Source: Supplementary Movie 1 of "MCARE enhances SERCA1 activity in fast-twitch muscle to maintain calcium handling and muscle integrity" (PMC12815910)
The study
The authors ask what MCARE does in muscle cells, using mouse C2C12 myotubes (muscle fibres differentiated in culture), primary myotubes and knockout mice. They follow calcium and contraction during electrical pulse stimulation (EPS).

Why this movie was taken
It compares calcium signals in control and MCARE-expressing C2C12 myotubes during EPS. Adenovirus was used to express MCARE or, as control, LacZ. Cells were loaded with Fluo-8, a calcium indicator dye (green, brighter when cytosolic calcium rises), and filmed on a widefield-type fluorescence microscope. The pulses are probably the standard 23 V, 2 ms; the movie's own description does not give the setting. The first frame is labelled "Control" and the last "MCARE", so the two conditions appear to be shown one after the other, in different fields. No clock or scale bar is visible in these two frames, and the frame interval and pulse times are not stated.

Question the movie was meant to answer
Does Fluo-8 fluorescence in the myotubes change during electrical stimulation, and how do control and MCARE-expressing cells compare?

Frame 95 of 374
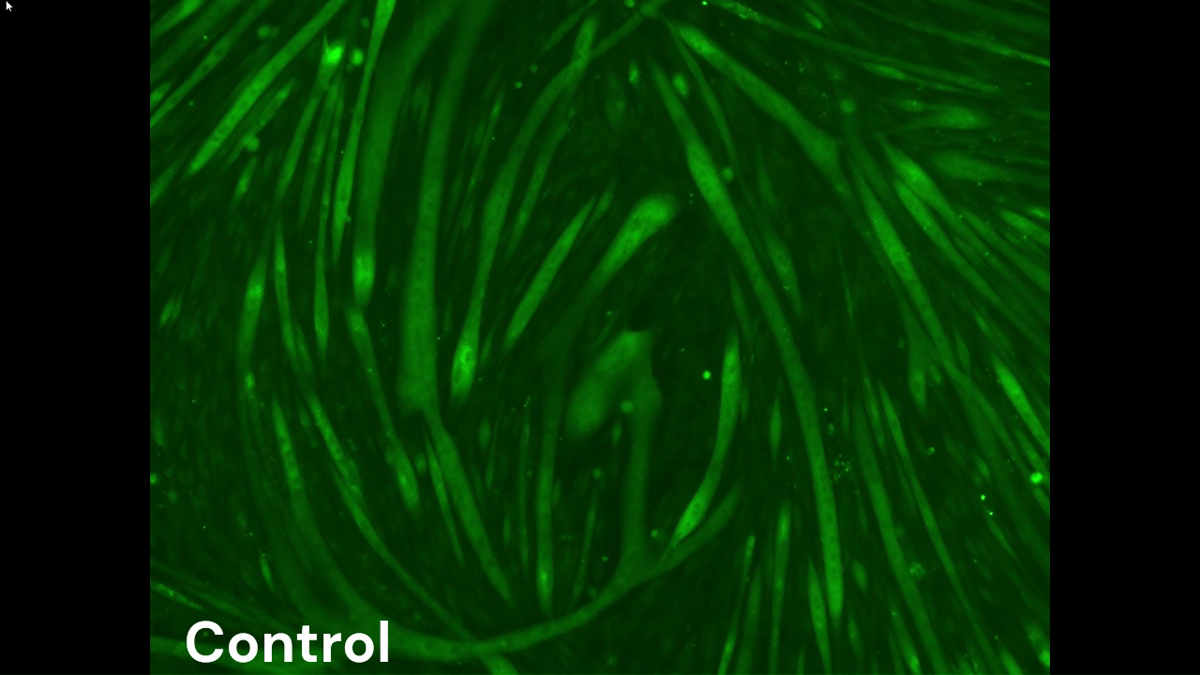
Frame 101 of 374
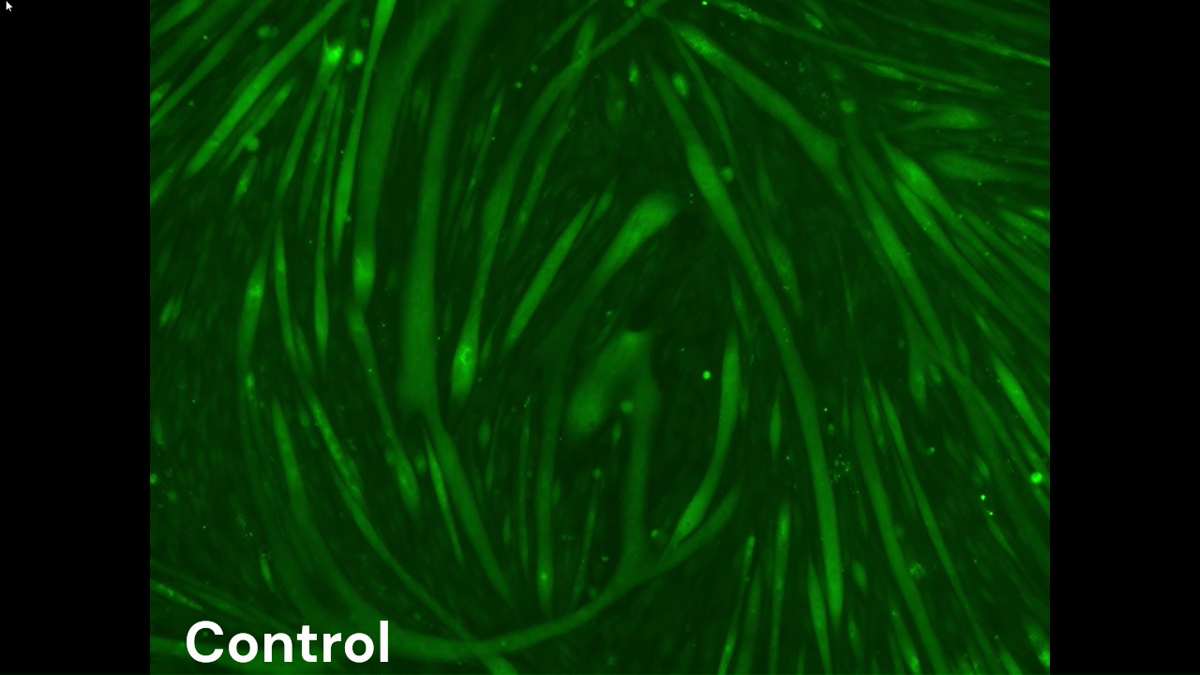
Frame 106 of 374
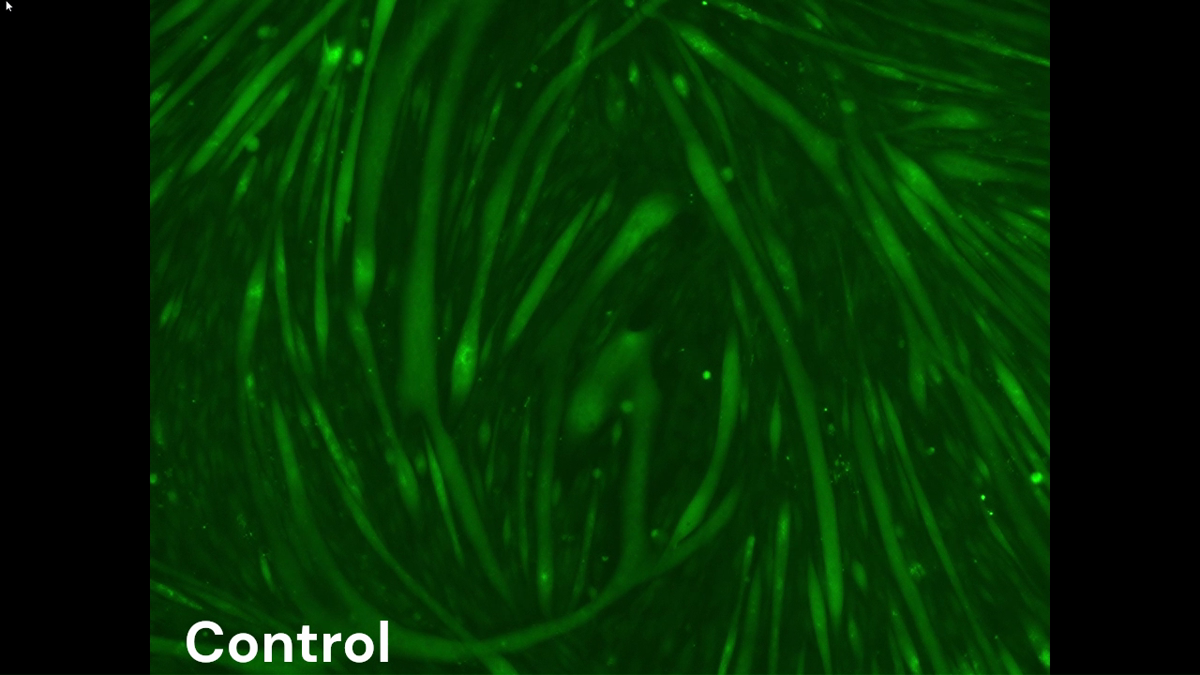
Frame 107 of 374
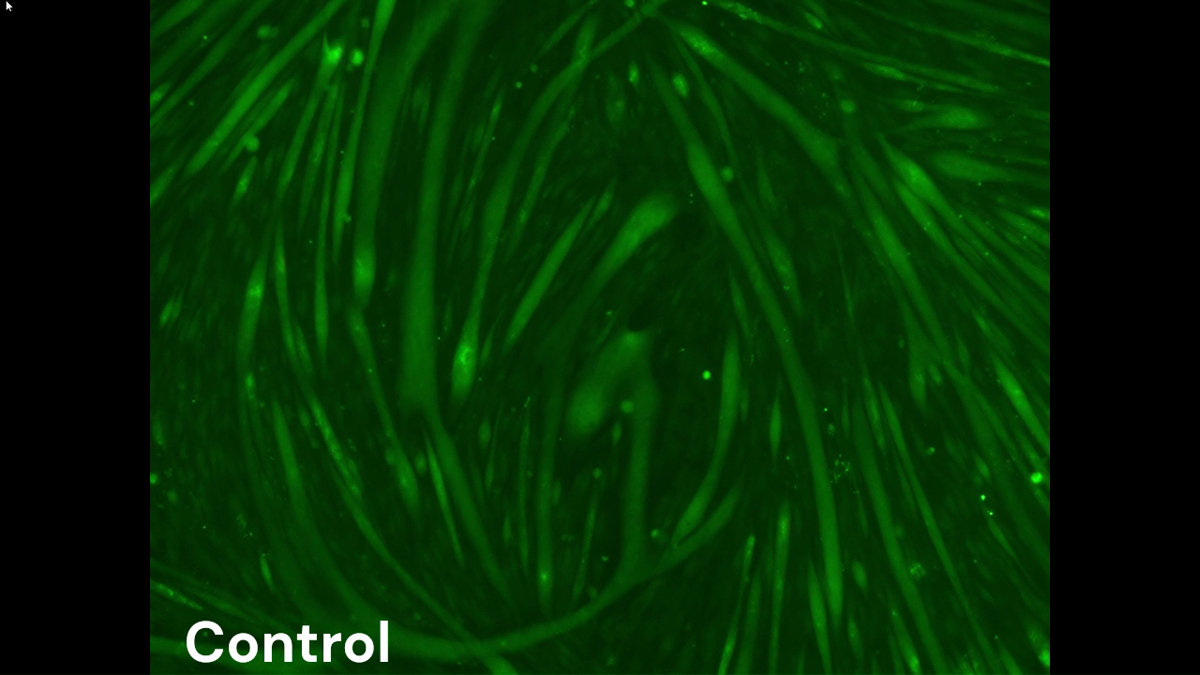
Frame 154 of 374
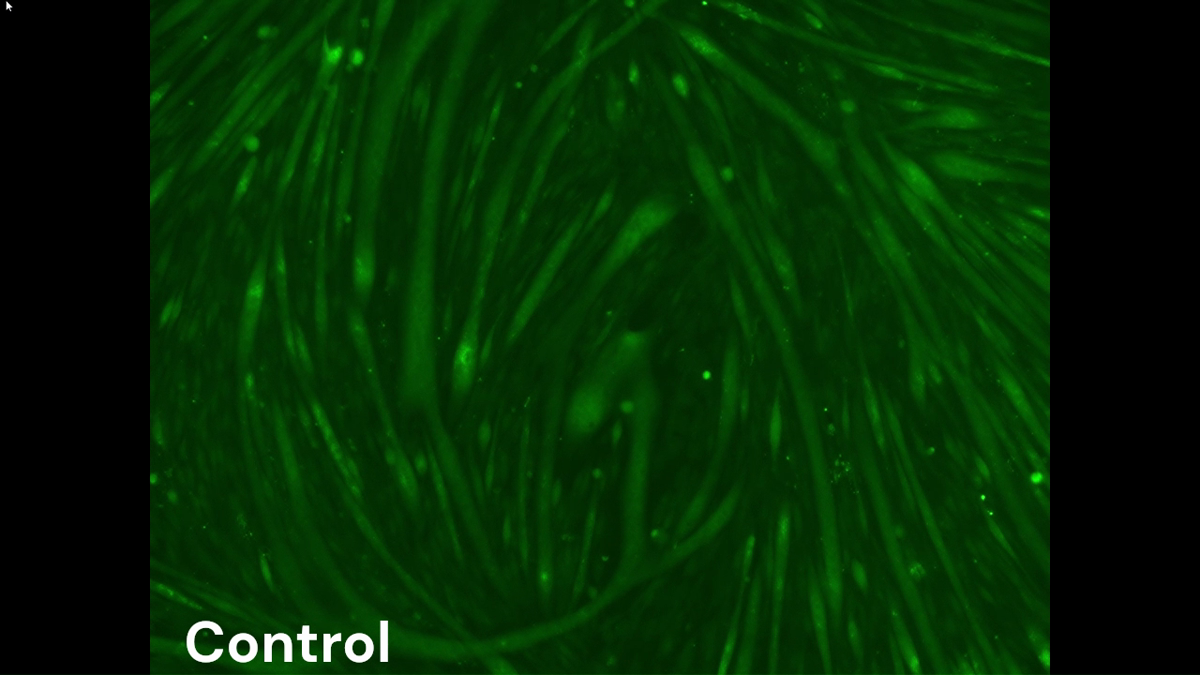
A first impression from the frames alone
MCARE tubes release less calcium but clear it with the same time course. Seen: the most responsive tenth of the field rises about 54% above rest in control and about 22% with MCARE. Scaled to its own peak, the decay is near 15 frames in both. Inference: this favours less RyR1 release, a smaller store or weaker excitation over faster SERCA uptake. The image is held for about 4 to 6 frames, so a missed peak could cost roughly a quarter of the height at this decay rate, which is too little to explain the gap. Fluo-8 tends to saturate, which would compress the larger control rise and hide part of the difference. A store lowered by SERCA inhibition is less simple, because slower uptake should also lengthen the decay unless buffers or dye set that rate. Limits: one field each, unknown pulse settings, and possible differences in background and display scaling.

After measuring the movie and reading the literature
MCARE shrinks calcium pulses far more than it shortens them
After one electrical pulse, all 26 measured muscle tubes making extra MCARE showed a smaller calcium rise than all 31 control tubes, while the signal faded only slightly faster; why the rise is smaller was not tested.

The decisive tests, store content, membrane voltage and RyR1 function, are missing, so what follows separates a firm observation from an untested cause.

Myotubes release calcium when a pulse excites them, and the SERCA pump takes it back. A faster pump should mainly shorten the signal; a weaker release should mainly lower it. The first reader saw a lower signal of unchanged duration with MCARE and inferred reduced release.

The lower signal is real in these two fields: 26 of 26 MCARE tubes peak below 31 of 31 control tubes. The top tenth rises 54% in control and 23% with MCARE, surviving background subtraction and gamma correction. The unchanged duration is only approximate. Fitted tau is 15.8 and 13.8 frames, also in amplitude-matched pixels. Yet half-times are 9 and 9 frames, area over peak is equal, gamma 2.2 cuts the gap to 6%, and frame holds are irregular. This movie alone cannot settle a 13% difference. My by-eye reading of the paper's mean 2 ms trace gives 0.50 and 0.43 s, the same ratio.

The useful point is the size mismatch. In a simple release-and-clearance calculation this speeding lowers the peak by about 1-5%, not 58%. Thapsigargin slows decay greatly but raises the peak only about a quarter, and knockout tubes have higher peaks without visibly slower calcium decay. I therefore prefer reduced effective release alongside some faster uptake, at about 50%.

Several results favour the authors' SERCA account instead: a 29% shorter tau at 6 ms, a significant thapsigargin rise in peak, raised resting fluorescence and slower relaxation in knockout tubes, and unchanged RyR protein and share of responding tubes. Pump binding before the first image could also reconcile the sizes. So the first reader's contrast, release rather than SERCA, is too sharp.

Little is new. The paper plots and tests the amplitude drop. A reviewer raised both the store paradox and a sodium-channel effect, and the authors replied in favour of SERCA. TMEM233 modestly alters NaV1.7 inactivation in HEK cells, and lowering myoregulin in C2C12 tubes raises the store, which makes a smaller MCARE transient harder to derive. What I did not find stated is the 2 ms mismatch, and a gap that narrows with a longer pulse. In Movie 2, three of three MCARE twitches are weaker, consistent but not discriminating. Pulse-width series with a voltage dye, plus caffeine-evoked release, would decide.

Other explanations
1. Authors' reading: faster SERCA uptake alone lowers the peak. For: shorter tau at 6 ms, thapsigargin and knockout F0 and T50 in the expected direction. Against: size mismatch above; knockout calcium decay not visibly slower. Possible rescue: very fast binding of calcium by the pump before the first image, untestable at this frame rate. About 27%.
2. Field, maturity, loading or display differences. For: one field each, unknown gamma, median resting brightness 53 and 46. Against: the paper finds the same amplitude gap in 18 tubes per group from six fields with equal F0, and differentiation indices are unchanged. About 13% for amplitude; considerably higher for the 13% tau gap in this movie alone.
3. Fluo-8 non-linearity or added calcium buffering. Saturation would shrink, not create, the gap; extra buffer usually slows decay. About 6%.
4. Missed peak or screen-recording hold: needs about 11.5 frames against a 4-frame hold. About 4%.

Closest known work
Nearest: PMC12815910 (source, opened): same amplitude result with more replicates; concludes SERCA1 activation. What is left is only the 2 ms comparison, a large peak change beside a small decay change.
PMC10147923 (opened): TMEM233, the same protein, associates with NaV1.7; co-expression without toxin has small effects on fast and slow inactivation. Same protein and a possible excitation route; differs in HEK cells and sensory neurons, minor shifts, no muscle calcium.
PMC9536258 (opened): in C2C12 myotubes, lowering myoregulin through NR1D1 raises releasable store, and adding myoregulin lowers it. Same pathway as proposed for MCARE, but predicts a fuller store; no pulses.
PMC3534077 (search abstract only): Fluo-8 transients in pulsed C2C12 myotubes, no MCARE.
PMC6202051, PMC8203291 (search abstracts only): DWORF activates SERCA.

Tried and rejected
First crop included black margin, so its top tenth was not comparable; redone with true edges (150-1049) in a check. Amplitude-matched pixels did not remove the tau gap. Dye saturation as cause of slower control decay: tau does not rise with peak inside control (tube r = -0.19; MCARE r = -0.55). Codec-noise correlation to find true camera frames: dominated by compression, failed. Drift, clipping, other pre-pulse transients: none found. Background and gamma change values, not direction. Against my reading that decay differs: half-times 9 and 9 frames, equal area/peak, and a gap of only 6% at gamma 2.2.

